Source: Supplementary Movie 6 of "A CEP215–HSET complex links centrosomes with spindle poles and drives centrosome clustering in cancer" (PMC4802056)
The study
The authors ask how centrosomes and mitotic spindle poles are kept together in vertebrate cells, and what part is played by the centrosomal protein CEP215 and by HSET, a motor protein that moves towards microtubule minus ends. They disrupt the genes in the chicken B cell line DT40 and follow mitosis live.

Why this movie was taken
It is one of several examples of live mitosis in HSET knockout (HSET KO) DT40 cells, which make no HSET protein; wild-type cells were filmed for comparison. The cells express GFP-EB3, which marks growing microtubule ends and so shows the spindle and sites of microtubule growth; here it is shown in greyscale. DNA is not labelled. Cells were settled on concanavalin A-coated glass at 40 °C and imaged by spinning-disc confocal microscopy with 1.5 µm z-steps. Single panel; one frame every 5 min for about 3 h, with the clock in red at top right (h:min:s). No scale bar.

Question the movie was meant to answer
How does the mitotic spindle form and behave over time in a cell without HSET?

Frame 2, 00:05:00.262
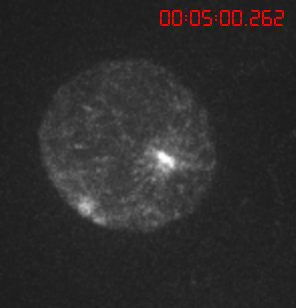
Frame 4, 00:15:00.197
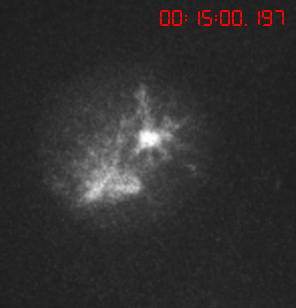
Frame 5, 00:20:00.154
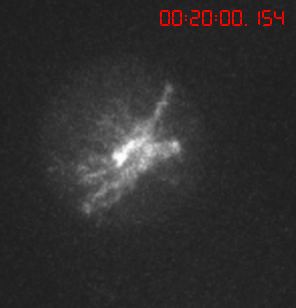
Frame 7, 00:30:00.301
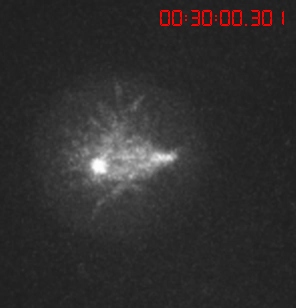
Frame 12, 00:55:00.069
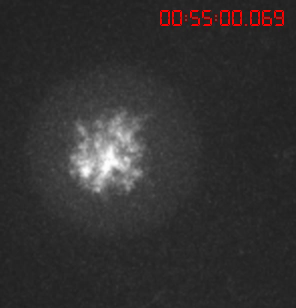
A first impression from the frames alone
The poles approach each other steadily over about 20 min, so the bipolar layout is lost gradually. Frames: the tip of the narrow neck can be followed as a protruding spot to frame 10, moving inward at each step. The opposite focus stays nearly in place. By eye, the separation falls from about half the cell width to about 0.3 while the array becomes rounder and broader. By frame 11 only a near-central bar-like focus is clear. Inference: this could be slow inward collapse of one pole, or steady tilting of a spindle of constant length. Knowledge: HSET is usually thought to pull inward against Eg5, so collapse without it would be unexpected and would point to dynein or weak outward sliding. The notes describe the loss of bipolarity but not this gradual one-sided approach.

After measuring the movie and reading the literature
Spindle poles draw together before dividing normally
In one chicken cell lacking the motor protein HSET, the two visible spindle ends come closer in the flat image over about 20 minutes, an event the authors already label a temporary collapse, and the images cannot separate true shortening from the spindle tipping on end.

The deciding test, 3D distance between the poles, cannot be run on these flat movies, so cause is untested. What is seen, in one cell, is that the two bright ends of the spindle draw together from 0.47 to 0.28 of the cell diameter between frames 6 and 10, after which the tip cannot be told from its surroundings. The approach is not steady: it drops, pauses and drops again. It is less one-sided than it looks; relative to the drifting cell both ends move, the tip about two and a half times as far. Nor is frame 6 a fresh start: at frames 4-5 the brightest foci were only 0.42 and 0.32 of a diameter apart amid long microtubule fans.

Inward collapse or tilting? The brighter array widens at three of four cut-offs, which a simulated rigid tilt does not do. Against that, the lowest cut-off shows narrowing and 27% area loss, and mid-spindle width has no trend. Total EB3 signal is no test, because the projection type is unknown.

Approach of the foci is not special to this cell. It is measured in 3 of 5 other movies, one cell each: wild type, a CEP215 mutant and a tripolar HSET knockout, where the triangle shrinks slightly beyond what rigid tilt allows. HSET knockout Movie 5 shows no sustained approach and Movie 3 could not be scored. The one-focus rosette is seen in 0 of 5.

Tilt probably contributes. The rosette persists to frame 14, yet the cell elongates by frames 15-16 and has furrowed by frame 17, with one daughter dimmer and mostly, not always, softer. A true monopole would have had 5-10 minutes to regain two poles. I favour compaction plus partial turning end-on (45%) over true collapse (30%) and pure tilt (20%).

The paper reports the event: its caption names a collapse into a transient monopolar configuration, and the text and Fig. 3h give 24% of 42 HSET knockout cells. I found no pole-distance curve or mention of tilt. 'Soon after nuclear envelope breakdown' and the fixed example in Fig. 3f suit frames 4-5 as well as frames 9-14. The remark that collapse without HSET is unexpected is weakened by the authors' own conclusion that HSET maintains early bipolarity, and by shorter spindles after HSET degradation in RPE-1 cells (PMC9393730). Dynein and Eg5 are untested.

Verdict: a partly correct description of an event already in the paper. What is left is the stepwise time course in one cell and a caution about spindle orientation.

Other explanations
1. True collapse into a monopole, then fast re-bipolarisation, as the caption states: about 30%. For: the authors recorded z-stacks and score it in 24% of 42 HSET KO cells; Fig. 3f shows a fixed collapsed spindle with adjacent centrosomes. Against: no clear side-on bipolar spindle between the rosette (frames 9-14) and anaphase, leaving only 5-10 min to regain two poles. The fans and paired foci in Fig. 3f, and the timing 'soon after nuclear envelope breakdown', fit frames 4-5 at least as well (inference).
2. Pure tilt at constant length: about 20%. For: dimmer daughter, quick anaphase, area loss at low cut-offs, no trend in mid-spindle width, and a reversible dip in Movie 5. Against: rounder and wider array at 3 of 4 cut-offs, beyond the simulated tilt.
3. The tip is a detached centrosome drawn back, not a pole: about 5%. Detachment is common in these mutants; there is no centrin label, so it is untested.
Motor balance (dynein or weak outward sliding): untested.

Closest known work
PMC4802056 (source, passages opened): same movie and same event, named collapse; what is left over is only the stepwise time course and the tilt caution.
PMC9393730 (passages opened), nearest other paper: HSET degradation in RPE-1 gives shorter metaphase spindles (13.47 v 15.12 um), and HSET does not oppose Eg5 there. Same: poles closer without HSET, so shortening is not unexpected. Differs: modest, no collapse without Eg5 inhibition in the passages read.
PMC12121739 (passages opened): HSET knockdown in cancer cells, multipolarity and pole fragmentation; no collapse in the passages read.
PMC8394630 (abstract only): bipolar spindles collapse to monopolar after ATAT1 depletion, as reported for PLK1; same kind of event, other genes.

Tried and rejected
Repeated or spliced frames: none in the main movie; Movies 2 and 3 contain many exact repeats, so unique frames were used there. Bleaching or rescaling: background and cytoplasm steady. EB3 signal as a tilt test: dropped, since it depends on the unknown projection type. A first tilt simulation was unusable because bright foci dominated thresholding; it was redone without foci, so it tests the array body only. Daughter softness supports defocus in frames 15-19 and 21-24 but frame 20 goes slightly the other way (0.150 v 0.154). Automatic diameters for Movies 1 and 2 are approximate, so Movie 2 is given in px. Tilt angles printed in a check assume constant length and are not evidence.

